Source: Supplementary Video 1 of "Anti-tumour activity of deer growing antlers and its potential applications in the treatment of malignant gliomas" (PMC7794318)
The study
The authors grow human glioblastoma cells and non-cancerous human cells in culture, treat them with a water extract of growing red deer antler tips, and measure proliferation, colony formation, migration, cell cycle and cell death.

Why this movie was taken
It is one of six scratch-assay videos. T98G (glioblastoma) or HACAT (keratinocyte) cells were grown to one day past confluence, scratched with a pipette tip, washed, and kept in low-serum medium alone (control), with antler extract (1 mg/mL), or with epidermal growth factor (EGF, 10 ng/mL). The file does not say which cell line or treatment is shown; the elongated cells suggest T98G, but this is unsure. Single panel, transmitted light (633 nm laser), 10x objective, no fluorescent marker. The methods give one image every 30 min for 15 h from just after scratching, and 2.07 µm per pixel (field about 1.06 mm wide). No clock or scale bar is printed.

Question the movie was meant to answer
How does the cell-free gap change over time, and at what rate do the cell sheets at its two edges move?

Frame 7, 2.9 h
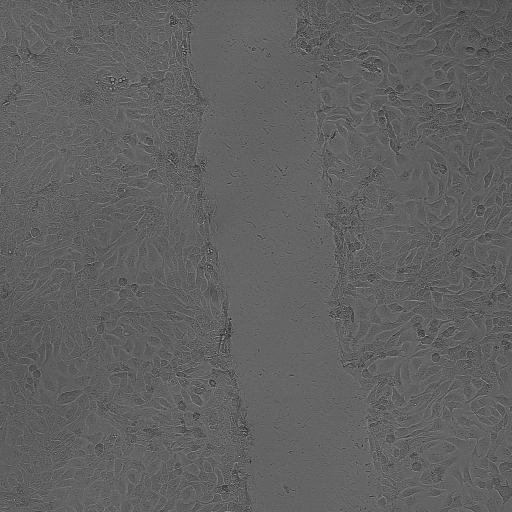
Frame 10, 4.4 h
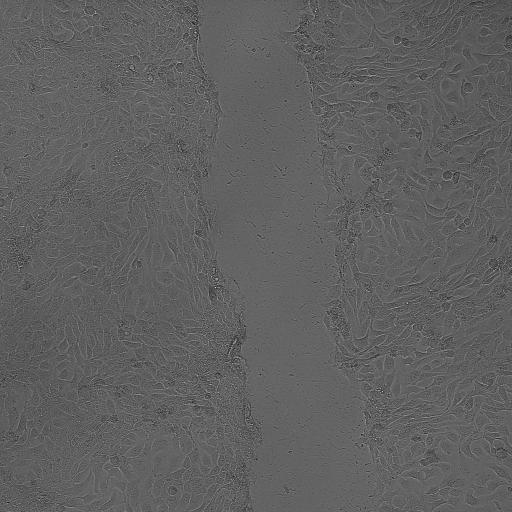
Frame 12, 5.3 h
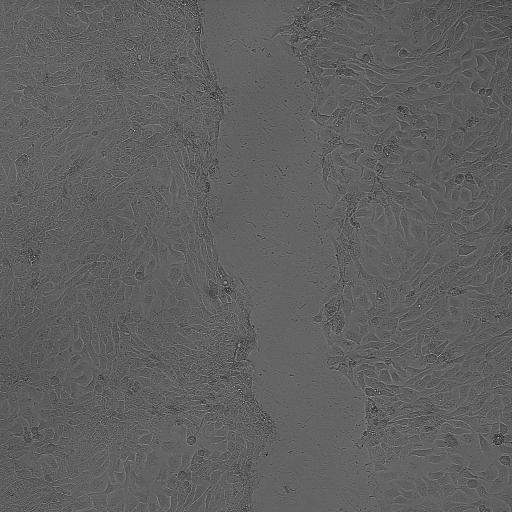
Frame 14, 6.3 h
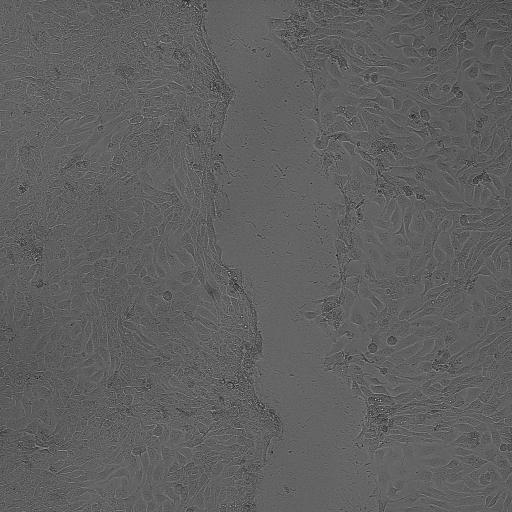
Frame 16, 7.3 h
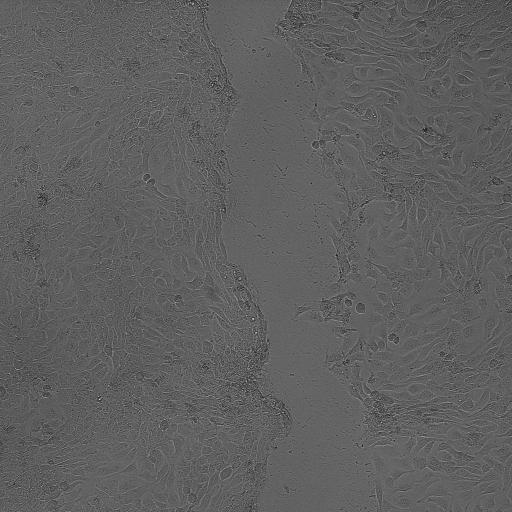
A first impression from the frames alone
Both cell layers flow in the same direction, so the right layer moves away from its own wound. Shown: from about 3 to 8 h the right interior drifts away from the gap at roughly 15-25 µm/h while the left interior moves into it. Debris on the bare substrate stays fixed, so stage drift does not explain it. Known: a free edge normally draws an epithelial sheet toward open space. Inference: a directional influence larger than the wound may act on both sheets, such as a culture-wide density gradient, another free edge outside the field, or collective flow already present before the scratch. If so, closure rate here partly measures background flow, not only the wound response.

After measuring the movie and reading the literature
Skin-cell sheet flows away from its own wound
In the one untreated scratch movie of human skin cells, the gap narrowed almost only from the left, because the right-hand sheet's edge hardly moved while most of the cells behind it drifted away from the gap for several hours.

The cause is untested and the result rests on one movie: 1 of 6, or 1 of 3 with these cells. There is no second control well, no wider field and no imaging before the scratch.

What is seen is solid. The movie is the untreated HaCaT keratinocyte control, not T98G. Debris on the bare plastic stays put, so cells are what moves. From about 3 to 9 h the right interior moved away from the gap at 22.7 µm/h by velocimetry (95% 18.7 to 25.8) and at a median 13.9 µm/h by tracked clumps, 28 of 35 going away and 2 toward. The left interior moved into the gap. Over the first 5.8 h the left front advanced 71 to 114 µm in each quarter of its length, while the right margin shifted by no more than 24 µm, in either direction. So the gap narrowed almost only from the left.

The reversal is not uniform. In the upper right, 52 of 52 track segments go away from the wound at 3 to 6 h. In the lowest quarter it is 15 of 22, then 19 of 36 with 12 toward, and velocimetry there turns toward the wound after about 6 h. The whole flow is gone by 12 h.

In the other two HaCaT movies, with EGF or extract, the right sheet moves toward its wound in 36 of 36 and 47 of 49 tracks. T98G sheets barely flow. With one well per condition, this cannot be called a property of the control treatment.

The first reader suggested one influence larger than the wound acting on both sheets. The right sheet does need something besides its wound, and its speed rises toward the outer edge of the field. For the left the evidence is mixed: faster than in the extract movie at 1 to 3.4 h (34 against 26 µm/h) but slower later (21 against 32). Flow from before the scratch is not excluded: the upper right already moves away at 17 µm/h in the first 1.5 h, though the lower right does not. A pull from an unseen edge and a large swirl are about equally likely; I found no thinning to support stretch.

HaCaT sheets are known to make millimetre-scale flow without a wound (PMC6131553), and local backward motion in advancing sheets is also known (PMC5990758). What remains is a new case: such flow running away from a wound in view. The source reports only gap area, so in this well its rate mixes one moving sheet with one stalled one.

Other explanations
1. Off-field free edge, tear or sparse area pulling the sheet (about 30%, within the best explanation). For: speed rises outward. Against: not visible; no thinning measured; lower quarter differs.
2. Self-organised flow or part of a large swirl (about 30%, within the best explanation). For: after 6 h velocimetry has the top right moving away (+25 to +14 µm/h) and the bottom right moving toward the wound (-10 to -17) and up, a shear that fits a swirl. Against: usual trigger differs; tracks at the bottom are mixed rather than reversed.
3. Flow already present before the scratch (about 17%). For: in the first 1.5 h the upper right already moves away at 17 µm/h (11 of 13 segments, 1 toward). Against: the lower right does not (9 of 28 away, 13 toward) and the whole right side builds from 2 to 11 to 17 µm/h. Not excluded.
4. One influence pushing both sheets (about 15%). For: the left is faster than in the extract movie early on (34 against 26 µm/h at 1-3.4 h). Against: it is slower later (21 against 32 at 3-6 h, 11 against 26 at 6-9 h) while the right is still reversed. Different treatment, so a weak comparison.
5. Stage or matching artefact (under 2%). Against: checks.
6. Elastic recoil after cutting (under 5%). Against: motion builds over hours and the margin does not retreat.

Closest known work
Nearest: PMC6131553 (opened by keyword passages): confluent HaCaT, no wound, mm-scale directional flow, mean maximum 37 µm/h, EGFR dependent. Same: cell line, similar speed, direction not set by a wound. Differs: starved and serum-stimulated, no scratch. Left as new: only that such flow can run away from a wound in the same field.
PMC9371707 (opened by passages): HaCaT sheet displacement on exit from quiescence in 7 mm wells; no wound experiment in the passages read.
PMC4109844 (opened by passages): waves travel back from a wound.
PMC5990758 (opened by passages): backward waves in advancing monolayers; states that proliferating sheets have more regions of negative velocity, so local reversal is already known.
PMC3781156 (not opened; abstract opening only): asymmetric HaCaT migration with fibroblasts and stretch.

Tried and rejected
Stage drift and matching artefact. A general property of HaCaT scratches (0 of 2 other HaCaT movies). T98G identity. My own first draft said the flow started near zero everywhere, that the left was never faster than in Video 3, and called the common vertical drift downward: a check and the sign convention (negative is up) correct all three. Texture scale as a density measure gave no trend. Edge positions after 8.7 h were not used because the gap is bridged.

